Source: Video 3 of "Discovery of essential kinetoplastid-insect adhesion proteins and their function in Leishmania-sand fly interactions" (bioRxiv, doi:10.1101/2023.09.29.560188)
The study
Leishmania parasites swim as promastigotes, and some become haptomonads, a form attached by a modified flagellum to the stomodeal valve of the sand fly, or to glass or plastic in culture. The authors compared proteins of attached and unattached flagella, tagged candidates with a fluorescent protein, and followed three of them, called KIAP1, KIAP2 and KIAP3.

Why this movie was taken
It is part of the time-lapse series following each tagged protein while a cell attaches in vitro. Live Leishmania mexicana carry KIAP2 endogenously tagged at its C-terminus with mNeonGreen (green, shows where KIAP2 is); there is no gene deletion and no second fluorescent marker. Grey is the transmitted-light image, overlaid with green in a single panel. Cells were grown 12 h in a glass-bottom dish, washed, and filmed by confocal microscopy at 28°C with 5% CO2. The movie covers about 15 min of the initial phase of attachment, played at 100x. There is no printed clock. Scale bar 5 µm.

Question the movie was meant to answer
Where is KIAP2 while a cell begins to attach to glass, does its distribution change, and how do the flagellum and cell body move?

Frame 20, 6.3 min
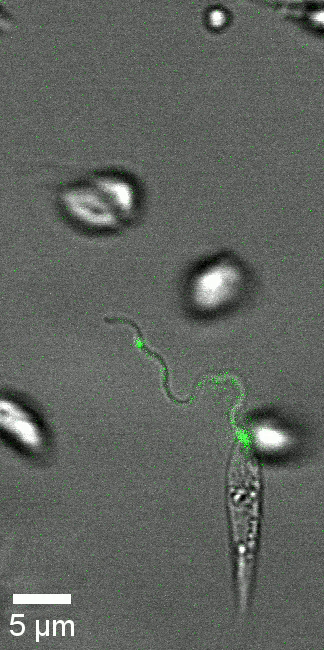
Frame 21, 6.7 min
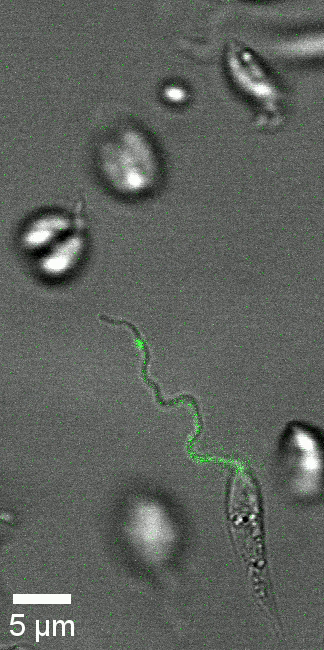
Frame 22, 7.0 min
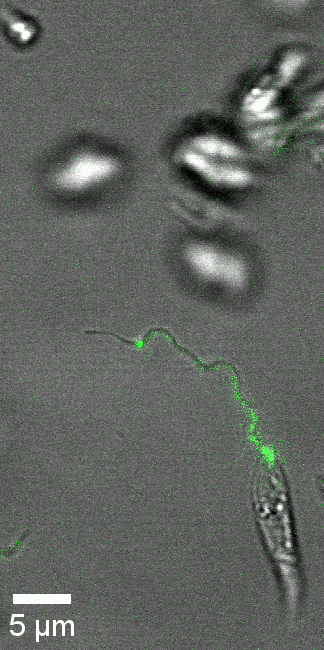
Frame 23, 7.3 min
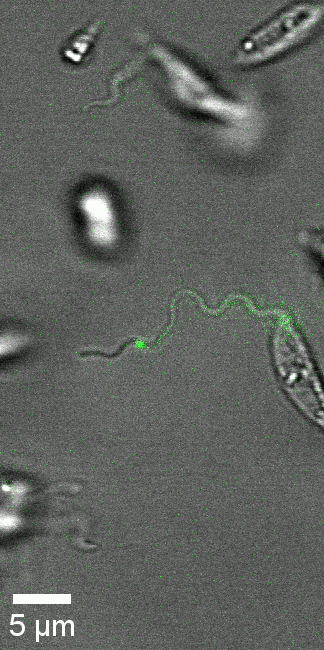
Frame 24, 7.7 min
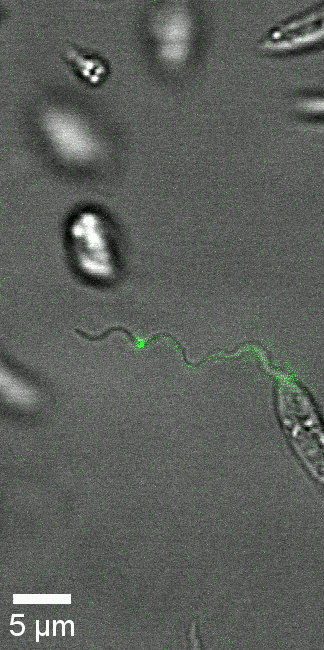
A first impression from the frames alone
The contact may work as a one-sided sieve that holds KIAP2 back as the flagellum passes through. The distal flagellum carried weak KIAP2 at about 1-4 min. Once flagellum has moved beyond the anchor it is almost empty of signal, although it is sharply focused, while the body side stays labelled and gets brighter as it shortens from about 22 to 11 µm. The sharp edge lies at the glass contact, not at any known flagellar landmark. Inference: KIAP2, or the structure carrying it, stays with the contact while the axoneme passes, so KIAP2 is concentrated by holdback as well as by new delivery. A barrier to outward transport would look the same.

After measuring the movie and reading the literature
Flagellum slides past its anchor, leaving KIAP2 behind
In one filmed Leishmania cell, about 10 µm of flagellum slides past the spot where it sticks to glass, and the part that has passed carries almost none of the adhesion protein KIAP2; what holds the protein back was not tested.

The decisive tests are missing: no axoneme or membrane marker, no z-stack, no photobleaching, and only one KIAP2 cell whose flagellum passes a contact. What follows is therefore a description with an untested cause.

This Leishmania cell sticks to glass near the tip of its flagellum, then moves its body up to that point. The point carries a KIAP2 spot that does not move. The free end beyond the spot grows from about 1 to 10 µm while the body side shortens from about 20 to 11 µm; in 13 complete traces the sum is 19-24 µm. The flagellum is sliding through the contact.

The passed side has far less KIAP2 in 15 of 15 frames. From frame 22 it measures 0-2.5, against 11-61 on the body side, though equally in focus. Because total length is nearly constant, distance from the tip identifies the same stretch, and flagellum 6-8.5 µm from the tip goes from labelled to dark. Some readings are weaker: a faint residue remains beyond the contact at frames 17-21 (up to 8.6), and signal spills 1-1.6 µm past the spot in several later frames. The weak 'distal' label of the first four minutes was on the body side. Body-side brightening cannot be judged: nine frames agree with a constant total, seven earlier ones are lower, and neighbours differ almost twofold through focus.

Is the contact a sieve? In one KIAP3 cell about 9 µm also passes a fixed spot and stays labelled in 5 of 5 frames scored, so the contact does not strip every protein. But KIAP3 starts along the whole flagellum, becomes uneven by frame 35, and is nearly gone distally by frame 110. The KIAP2 spot gains about what retention predicts per µm passed, but time is a confound and the spot nears saturation.

The paper's knockouts speak against the contact as sole cause. Without KIAP1 or KIAP3, when few cells adhere, KIAP2 still extends from the base and leaves a dim free end. It tapers in the clearest cell, so the contact may only sharpen or hold an existing domain. A scaffold reeled in from contact to body would look the same and fits KIAP2's place in the filamentous network.

The paper already describes the fixed spot, the approaching body and the shortening KIAP2 interval, and Fig. 2e shows the dark free end. Left as new are the measured loss on passing and the KIAP3 contrast. The nearest mechanism is Chlamydomonas gliding, where surface-held transport trains stay put as the axoneme slides.

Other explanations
(a) A proximal KIAP2 scaffold or domain, intrinsic to the flagellum, that ends at or is tied to the contact and is reeled in; nothing is sieved. About 30%. For: knockout extensions; KIAP2 in the filamentous network between plaque and cell tip. Against: the far boundary stays within about 1.5 µm of the anchor while the body approaches. A scaffold fixed to the contact is hardly distinguishable from holdback.
(b) Retrograde transport clears the distal flagellum. About 15%. For: swimming promastigotes keep KIAP2 at the base; weak residue at f17-21 fades later, as slow clearance would give. Against: no moving front seen, but frames are 20 s apart.
(c) Barrier to outward delivery alone. About 5%: does not by itself remove protein from flagellum that later crosses.
(d) Artefact of focus, bleaching or display. About 5%. Distal part in focus, anchor rises. The overlay is 8-bit and weak signal may be clipped.
(e) New delivery from the body as the main source of anchor gain: not excluded, compatible with all above; the face-value rise in a check favours it.

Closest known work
Nearest: PMC11322530, journal version of the source (passages read): same cell, fixed focus, approaching body, shortening KIAP2 interval. Left as new: the measured near-absence of KIAP2 on flagellum that has passed, and the KIAP3 contrast. 
PMC3679542 (passages read), nearest mechanism: in Chlamydomonas, IFT trains pause at surface contacts while dynein pulls the axoneme past; different organism, seconds not minutes, no one-sided clearance in the passages read. 
PMC13416946 (passages read): KIAP2 in the filamentous network; septin diffusion barriers mentioned only as a parallel for KIAP4. 
PMC10195081 (passages read): adhesion stages, loops, membrane deformation; no KIAP2. 
PMC11520290 (passages read): Crithidia adhesion near the base then shortening. 
PMC4731218 (abstract only): mobile flagella connector in T. brucei.

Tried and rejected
Shifted-mask nulls in the main movie mostly failed for lack of empty field. First distal baseline (wide corridor) was dominated by background, so local flanks were used. Integrated body-side signal as a test of conservation or delivery: undecided because of focus. Tip growth or shortening in place of sliding: disfavoured by near-constant total length in 13 frames. General exclusion of flagellar proteins at the contact: disfavoured by 1 KIAP3 cell, though its distal label fades later. Video 2 channel separation: too compressed. Three targeted literature searches found no direct precedent.

